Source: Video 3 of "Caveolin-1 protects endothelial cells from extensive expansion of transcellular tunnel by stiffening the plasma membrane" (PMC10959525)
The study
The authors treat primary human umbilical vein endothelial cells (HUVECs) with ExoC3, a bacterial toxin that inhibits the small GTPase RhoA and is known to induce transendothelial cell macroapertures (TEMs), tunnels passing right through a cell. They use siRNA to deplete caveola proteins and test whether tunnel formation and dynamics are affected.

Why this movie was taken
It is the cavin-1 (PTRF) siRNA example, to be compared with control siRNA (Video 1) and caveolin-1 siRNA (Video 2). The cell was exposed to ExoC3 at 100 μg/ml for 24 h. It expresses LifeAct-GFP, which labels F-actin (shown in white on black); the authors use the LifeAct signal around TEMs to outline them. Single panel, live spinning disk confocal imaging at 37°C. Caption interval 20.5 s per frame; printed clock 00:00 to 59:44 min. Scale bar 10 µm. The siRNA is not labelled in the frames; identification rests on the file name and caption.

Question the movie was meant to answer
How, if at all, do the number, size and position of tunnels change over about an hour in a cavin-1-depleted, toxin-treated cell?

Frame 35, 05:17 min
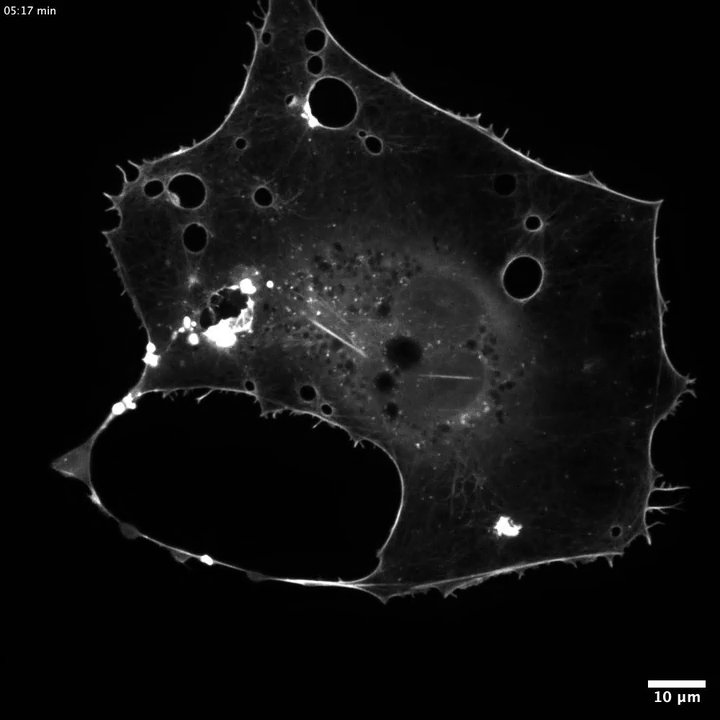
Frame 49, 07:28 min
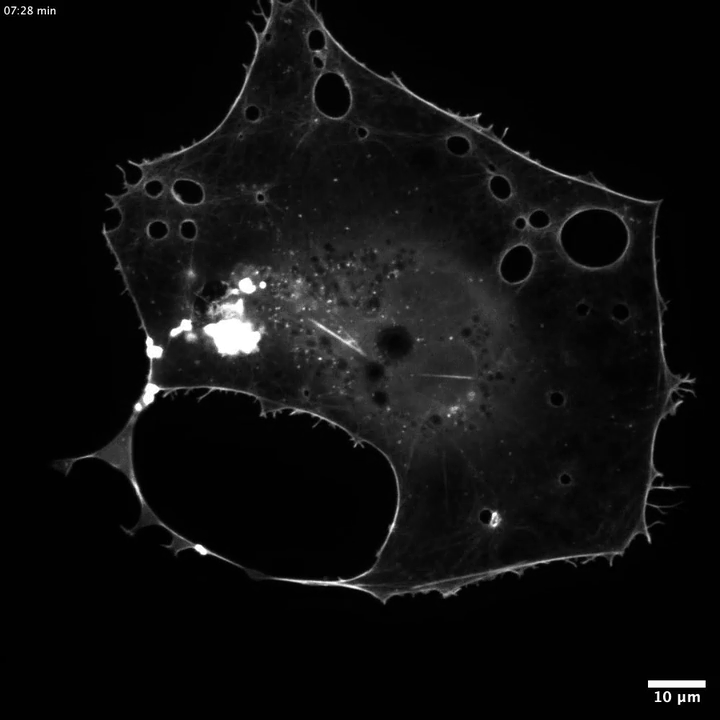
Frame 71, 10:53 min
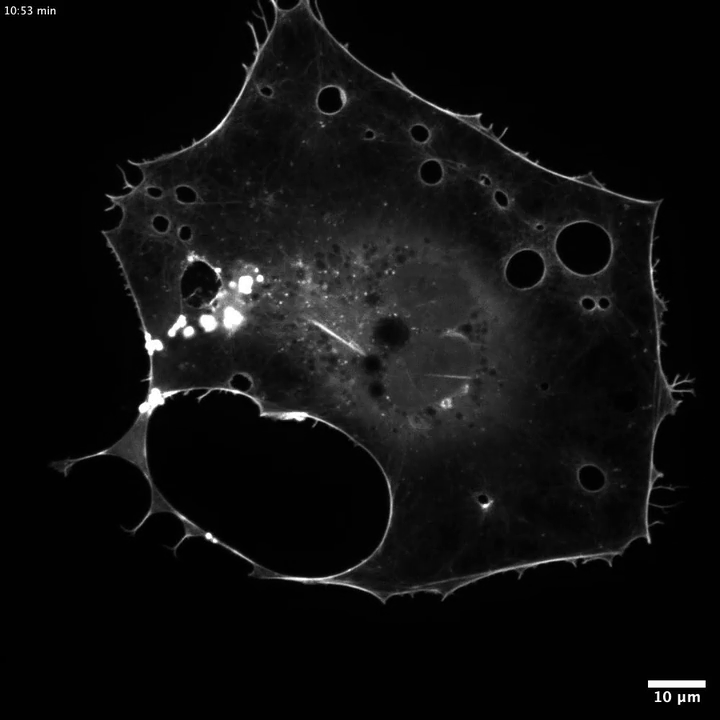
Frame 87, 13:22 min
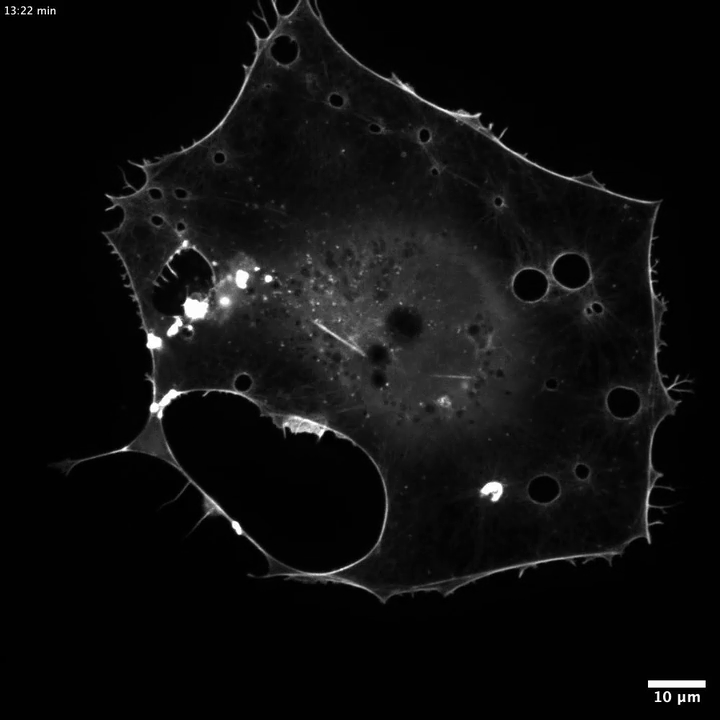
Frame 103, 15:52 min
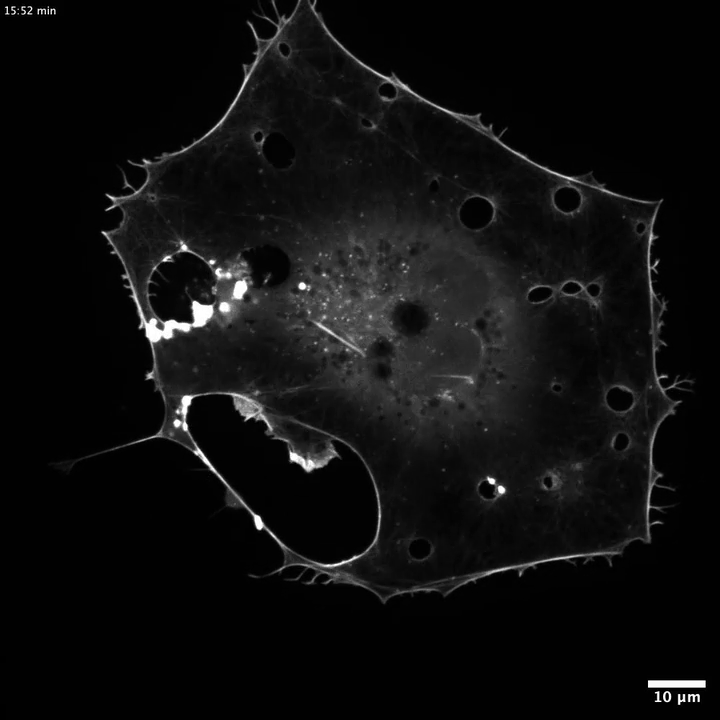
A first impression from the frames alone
New tunnels may pass through a full-width, actin-poor disc stage before they are truly open. Seen: several tunnels first appear as smooth, rimless grey discs 4-9 µm wide. Some look less dark than older holes and are already near final width; a LifeAct rim follows in one to a few frames. Established: tunnels are thought to start where apical and basal membranes meet, then widen under tension. Inference: some discs may be patches where the two membranes are closely apposed and actin is excluded over micrometres before perforation, rather than holes that grew from a point between frames. The notes treat every disc as already open. Very fast opening part-way through a frame, or low contrast in a dim periphery, could look the same.

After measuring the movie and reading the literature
Bare discs are tunnels that just opened
In one toxin-treated endothelial cell, the rimless discs are as dark as old tunnels in the very first image, so they look like tunnels that opened between two images and gained their actin rim later, not a separate unopened stage.

What cannot be tested comes first: LifeAct marks actin, so no measurement here can prove that membrane is absent from a dark disc. Membrane or fluid dye at about 1 s would be needed.

The first reader saw new tunnels in a cavin-1-depleted, toxin-treated cell appear as smooth grey discs without a rim, and proposed an unperforated, actin-poor stage. The discs are real. The movie holds 193 real images about 18.7 s apart, each stored twice. All five named discs appear within one interval with little or no rim; in four the rim is clearly brighter in the next image. Across 69 openings, 39 begin nearly rimless and 41 gain rim signal by the next image.

The greyness is not there. In five of five named discs the centre reads 2 grey levels in the first image and 2-3 later, against about 9-19 in the cell. Across 69 openings the first image is brighter than the next in 9, equal in 47 and darker in 13, with the caveat that detection required darkness. Two of the five discs were still widening. In seven sequences viewed, none passed through a sharp-edged grey disc, though a diffuse patch preceded the frame-187 hole. The same abrupt drop occurs in the siCTRL and siCAV1 movies, one cell each.

The ordinary account fits: tunnels widen within 10-20 s in the authors' one-per-second recordings (Fig 4D), and F-actin replenishes at enlarged tunnels in about 10 s after ablation (PMC5490010). An 18.7 s interval should show bare holes first and rims next. Cause of the delay is not tested here.

One by-product needs careful wording. Looking back, local actin signal was lower just before opening than two minutes earlier in 57 of 69 openings, 35 of 49 in siCAV1 and 10 of 14 in siCTRL, while matched closed sites did not change; compression did not create it in a simulation. Looking forward, it predicts little. In the main cell, dimmed patches opened next in 54 of 3968 cases against 462 of 56066 unchanged ones, and the strongest dimming did no better, 9 of 980; an unfiltered version showed no difference. In siCAV1 the enrichment was about twofold and graded, with few events. Dimming also extends outside the future edge. Selection of dim, variable regions could explain much of it.

Source Figs 1-4 and two Fig 1 supplements were opened; none shows pre-opening intensity. Ng 2017 could not be opened. What remains is an ordinary fast opening sampled slowly.

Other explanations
1. Full-width actin-poor membrane stage before perforation (first reader): about 5%. For: an actin-free double membrane could look as dark as a hole; one diffuse grey patch (frames 183-185). Against: interiors at old-hole level in 5 of 5 discs; discs 165 and 263 still growing; 1 s curves start from zero.
2. Opening part-way through an exposure as the source of greyness: about 5%. For: soft lower-left edge in disc 165. Against: its centre is already 2 grey levels.
3. Display contrast: a missing bright rim makes the disc look grey. Likely why the reader saw greyness; compatible with the best explanation.
For the by-product dimming: (a) local thinning or actin loss, about 35%; (b) selection or geometry (openings occur in already dim, variable thin regions, and dates are set by a darkness threshold), about 40%: forward test almost flat in this cell and surroundings also dim, 0.87-0.92 outside the future edge; (c) unresolved small holes or fading actin from earlier closures, about 20%, though the core ratio stays 0.71 in the 35 openings with no hole-dark pixels beforehand; (d) compression leak, about 5%: 90 synthetic abrupt discs through H.264 gave -0.011 to -0.038, against -0.026 without codec, original encoder unknown.

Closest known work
Nearest: PMC10959525 (source; opened passages and Figs 1-4): same tunnels and cells, area growing from zero within tens of seconds at 1 image/s; it does not measure interior intensity in the first image. PMC5490010 (Stefani 2017; opened passages): F-actin accumulates around tunnels during the opening phase, replenishment 10.1 s after ablation; same delayed rim, at spontaneous openings here rather than after ablation. PMC8185649 (opened passages): WAVE complex at tunnel edges and closure; differs. Ng 2017 (PMC5620373): not in the open collection; cited in the source for apical-basal contact before pore formation. Maddugoda 2011 and Tsai 2022 known only by citation. Left as new: nothing firm; only the unpredictive backward-looking dimming was not found in print.

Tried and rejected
First automatic detection with threshold 10 in the other movies picked up dim cytoplasm and gave NaNs; replaced by thresholds 6 and 8 with an 8-image hole-free history. A first forward test gave no output. Rerun with local minima of change: no predictive value in the main cell; siCAV1 28 of 6043 against 1 of 972 and siCTRL 5 of 3241 against 0 of 3699, too few reference openings; dominated by bright features moving away. Rerun on a steady-baseline grid: weak enrichment, main and siCAV1 only; siCTRL not run. I therefore withdrew the earlier claim of a testable precursor at 0.4. Rim timing in siCAV1 not used (14 of 49).

